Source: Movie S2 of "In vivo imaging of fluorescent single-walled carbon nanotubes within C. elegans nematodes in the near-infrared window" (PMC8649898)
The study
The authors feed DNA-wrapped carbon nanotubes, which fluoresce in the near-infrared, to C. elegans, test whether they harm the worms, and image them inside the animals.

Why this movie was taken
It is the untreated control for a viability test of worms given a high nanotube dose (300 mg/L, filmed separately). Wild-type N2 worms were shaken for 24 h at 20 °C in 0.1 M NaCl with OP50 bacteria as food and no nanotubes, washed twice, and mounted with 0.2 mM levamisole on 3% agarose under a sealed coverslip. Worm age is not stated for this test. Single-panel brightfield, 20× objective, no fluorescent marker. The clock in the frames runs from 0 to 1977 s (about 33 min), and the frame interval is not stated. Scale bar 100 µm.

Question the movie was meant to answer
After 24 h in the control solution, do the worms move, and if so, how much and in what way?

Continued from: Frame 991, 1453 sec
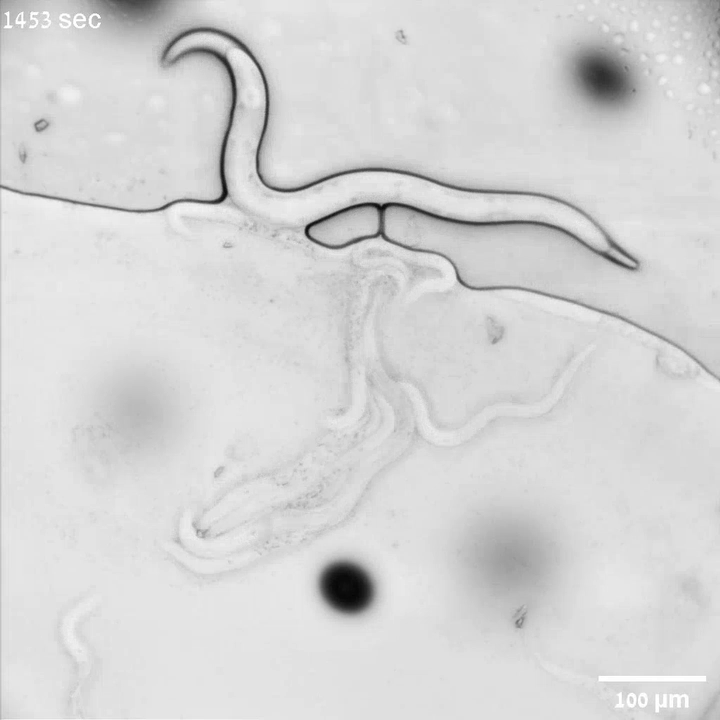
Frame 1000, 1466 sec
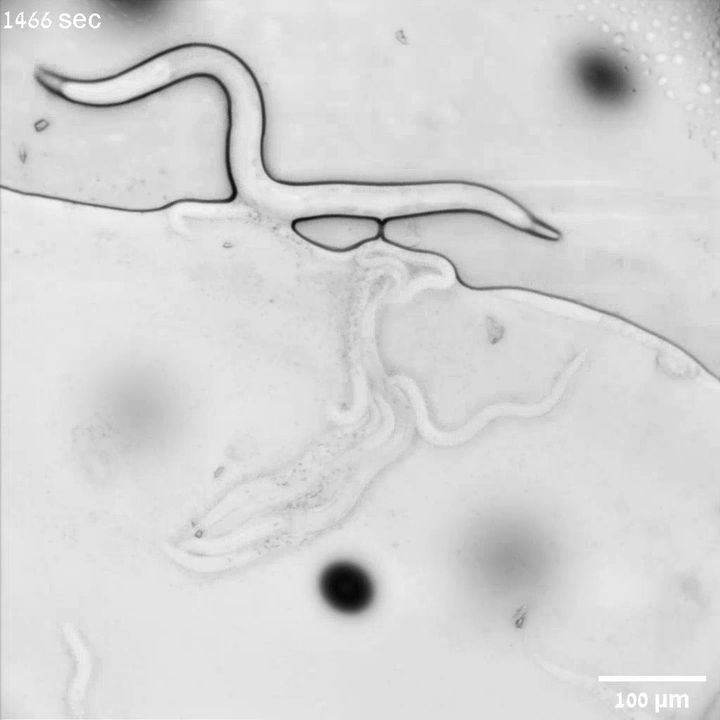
The wide worm's motor circuit completes another head half-wave. The head unhooks from its 1453 s bend and, by 1466 s, curves to the other side, the same side as at 1435 s, so one full bending cycle takes roughly 30 s. That supports my estimate of a rhythm much slower than in free crawling. The tail tip advances about 80 µm, speeding from about 5 to 7 µm/s, and the presumed terminal bulb keeps pace. The anterior crest stays nearly fixed as the body passes through it, so slip remains low. Farther back, the crest flattens, meaning the wave weakens as it travels or is pressed flat by liquid adhesion.

The lower newcomer withdraws its front by roughly 40 µm along its own curve, a short reversal with no visible contact to provoke it. In the hairpin worm's loop, the rounded turn vanishes after 1461 s, as if that segment pulled back; the outer outline that remains is probably track. The far worm advances about 10 µm.

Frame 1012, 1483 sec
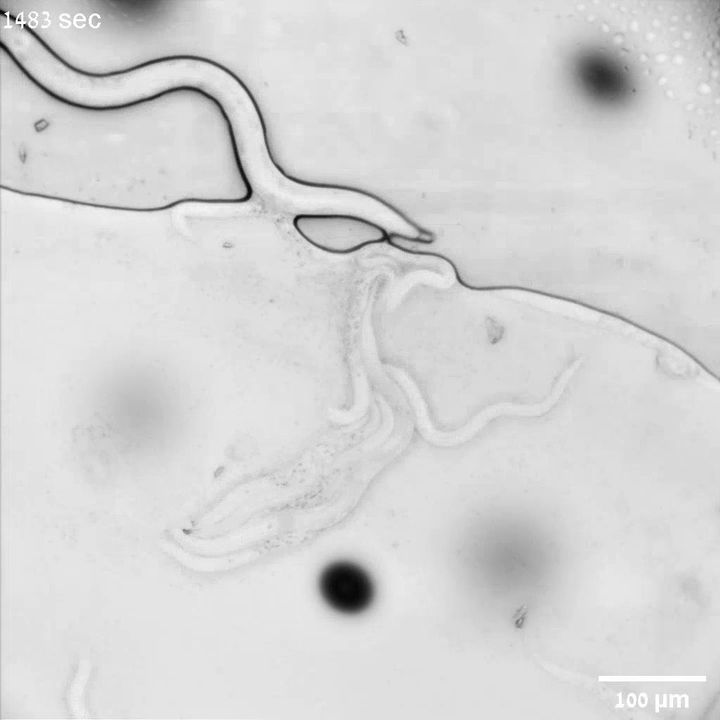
The wide worm's motor circuit keeps sending a well-gripped wave rearward, and the worm crawls head first out of the field by about 1475 s. Its tail tip advances about 120 µm, at 6–7 µm/s at first and nearer 9 µm/s after 1479 s, among the fastest progress so far. The two anterior bends stay nearly fixed while the body slides through them, so slip remains low there. The bend touching the film drifts rearward about 15 µm and opens. As the tail dips, the liquid bridge beneath it shortens, probably passively.

The lower newcomer withdraws another 35 µm, so its reversal is sustained rather than brief. The far worm crawls on: its front gains about 10–15 µm along the vacated route and its tail follows. The tapered end beside the coil separates and pushes about 20 µm into the film. In the hairpin worm's loop, debris shifts about 10 µm by 1470 s and a rounded turn reappears, so the worm is probably still there, not just its track.

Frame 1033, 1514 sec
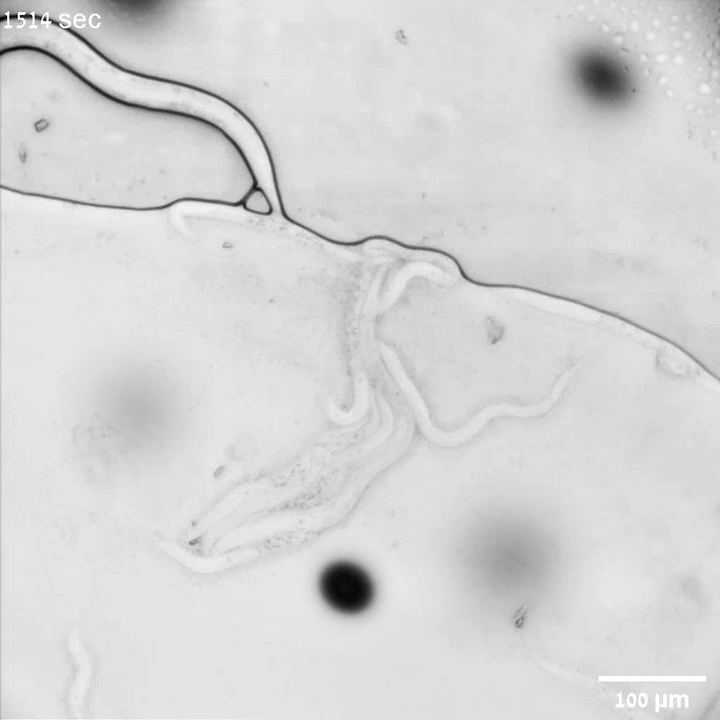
The wide worm's muscles keep pulling it forward, but its tail now catches in the film. The tail dips into the liquid over the edge coil by 1488 s and is drawn along the edge at about 4 µm/s while the posterior bends straighten, as in a body under tension. It then stays put from 1501 to 1505 s. By 1510 s it has jumped about 60 µm, its tip blurred by fast motion, and the rear has sprung into an arch. Slow loading then sudden release suggests the body's elasticity and muscle pull overcame capillary adhesion, though a rapid tail bend could contribute. The tail reattaches by 1514 s, sealing a small air pocket.

The lower newcomer's front re-extends about 30 µm, so its reversal was temporary. The far worm's front unbends and gains roughly 20 µm up the vacated route. The tapered end beside the coil reaches that route. In the hairpin worm's loop, the inner turn withdraws as debris shifts about 10 µm, supporting a moving body there.

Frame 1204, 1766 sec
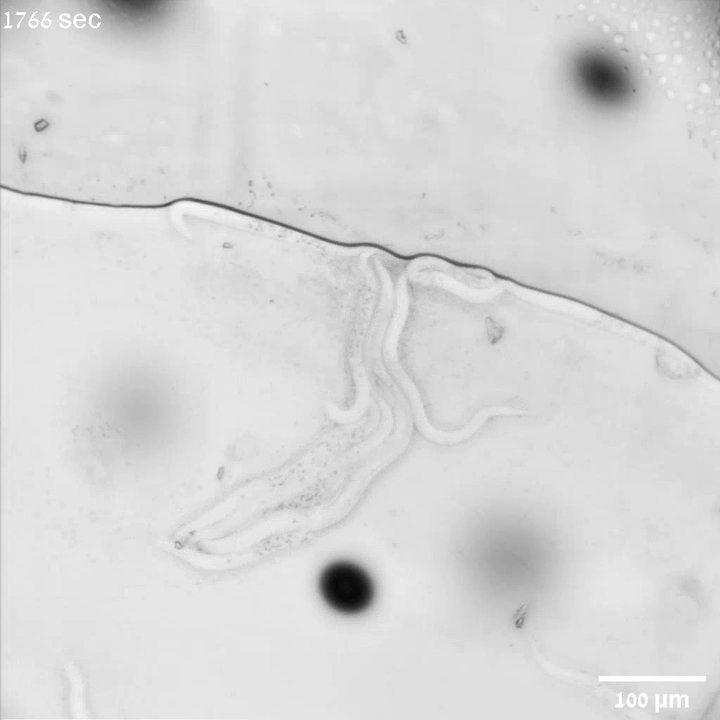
The smaller larvae keep their motor circuits active after 29 minutes on the mount, while the wide worm pulls its tail free of the film. Its tail covers roughly 240 µm by 1554 s, about 6 µm/s, and is gone by 1568 s. The liquid edge then smooths, confirming that the lifted meniscus was passive.

The far worm crawls up the vacated route to the edge. Front and tail each advance about 70 µm, so body length is conserved and this is crawling, not stretching, though at only 0.3 µm/s. On the way it meets the second worm's free end, and the two lie tip to tip from about 1541 to 1559 s. Both ends then bend apart: the second worm's withdraws, curls and by about 1600 s has swung to the other side, later reaching toward nearby debris and lying along the edge. Touch avoidance is a plausible cause, but similar swings occur here without contact.

In the lower loop, the hairpin worm's front, probably its head, turns up by 1585 s and pushes out of the old outline, displacing debris by 1638 s. It then withdraws, swings to the opposite side, reaches about 60 µm past the apex by 1722 s and retracts. That resembles head searching with reversals, and confirms a living worm there. The lower newcomer likewise alternates between extension and withdrawal, ending about 30 µm behind its start.

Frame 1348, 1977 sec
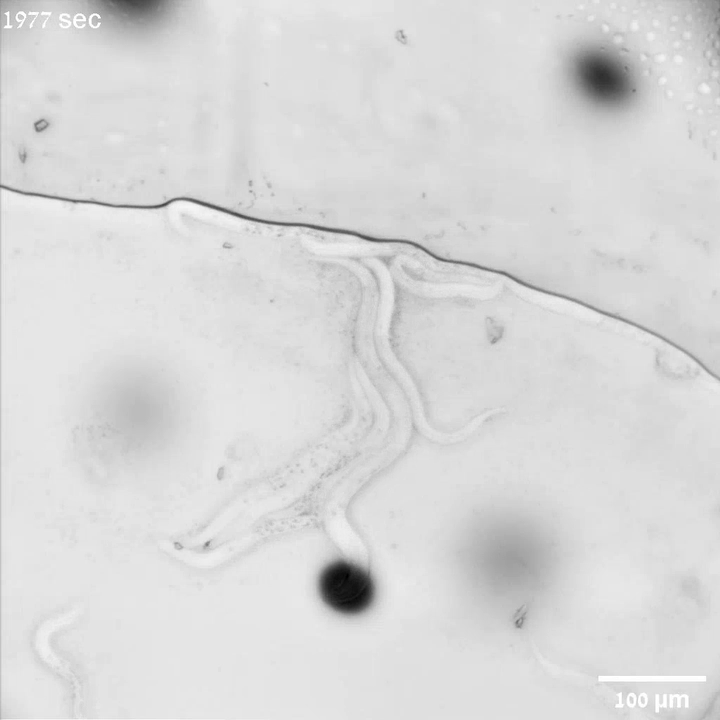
The lower-loop worm, probably the hairpin worm, backs up and re-steers, so its motor circuit can still switch between reversal and forward crawling after 33 minutes. Its front reaches the loop apex around 1801 s, withdraws roughly 90 µm by 1907 s, then bends out of the old route and pushes some 60 µm across to the neighbouring dark object by about 1959 s. The empty outline remains, confirming that much of the loop is track. A track guides the worm but does not trap it.

The hooked end in the upper route, probably the second worm's, withdraws, curls at the edge by 1907 s and then extends along it. On the far side of the coil, another limb swings outward, straightens along the edge and folds back. The far worm nets only about 20 µm. The lower newcomer crawls some 80 µm farther into view by about 1915 s, draws back slightly, then hooks its front to the other side.

These control worms are therefore alive and coordinated, though mostly slow, probably from levamisole and confinement.

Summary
Worms crawl when motor neurons alternately contract dorsal and ventral body-wall muscle and pass each bend rearward against a grip on the gel. Levamisole opens muscle acetylcholine receptors and opposes this by holding muscle contracted; at 1 mM it paralyses wild-type worms (PMC10486475). Several small larvae stayed coordinated in the thin film throughout, and the bodies at the edge moved more in the last six minutes than in the first, so paralysis did not deepen. The hairpin worm crawled out of its fold by 753 s and left the liquid edge by about 876 s. The far worm advanced from 1043 s, reversed about 110 µm between 1189 and 1299 s, then crawled up the vacated route to the edge by 1766 s. A wider larva, about 600 µm long, crossed between about 1308 and 1568 s at 3–9 µm/s, bending once per roughly 30 s. Its bends slipped most around 1422–1435 s, gripped well after 1444 s, and its tail caught in the film and sprang free by 1510 s. At 1977 s one larva, probably the hairpin worm, had steered out of its old loop. Meniscus shifts and air pockets were probably passive.

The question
Yes: at least five untreated worms moved after 24 h, by crawling, reversing, head bending and re-steering. Small larvae mostly advanced at 1 µm/s or less, with bouts near 2 µm/s and one reversal near 3 µm/s; the wide worm was faster. The clearest evidence is the far worm's new bends at 1083 s and its changed position at 1395, 1466 and 1977 s, and the wide worm's crossing at 1395 and 1466 s. The movie answers clearly whether and how they move, but only partly how much: the sample is small, bodies overlap, and levamisole and confinement probably slow them. It cannot give a survival fraction or, alone, show that nanotubes are harmless.

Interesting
First, the wide worm outpaced the smaller larvae several-fold. Levamisole sensitivity may differ with stage, or liquid drag may differ; the wide worm sped up as its head left the film, favouring drag. The difference is clear, its cause uncertain, and only one wide worm was seen. Staged worms could be filmed with and without levamisole, in matched films.

Second, at least two larvae, the second and far worms, used the vacated route. Displaced gel and liquid may lower resistance, though chemical cues or simple crowding are possible. I am fairly sure of the reuse, not of a preference. Worms could be offered artificial blank grooves against worm-made tracks, including chemosensory mutants.

Third, small larvae often alternated direction with little net travel, sometimes without visible contact. Contact may contribute: the far worm reversed at 1189 s after sliding along another worm's route, and two ends that met at 1541–1559 s then parted. Otherwise this could be dwelling-like behaviour, a drug effect on the motor circuit, or a response to confinement. I am confident of the alternation in the far worm, hairpin worm and lower newcomer, but not of its cause. Reversal rates across levamisole doses and film depths, with calcium imaging of command interneurons, would separate these.

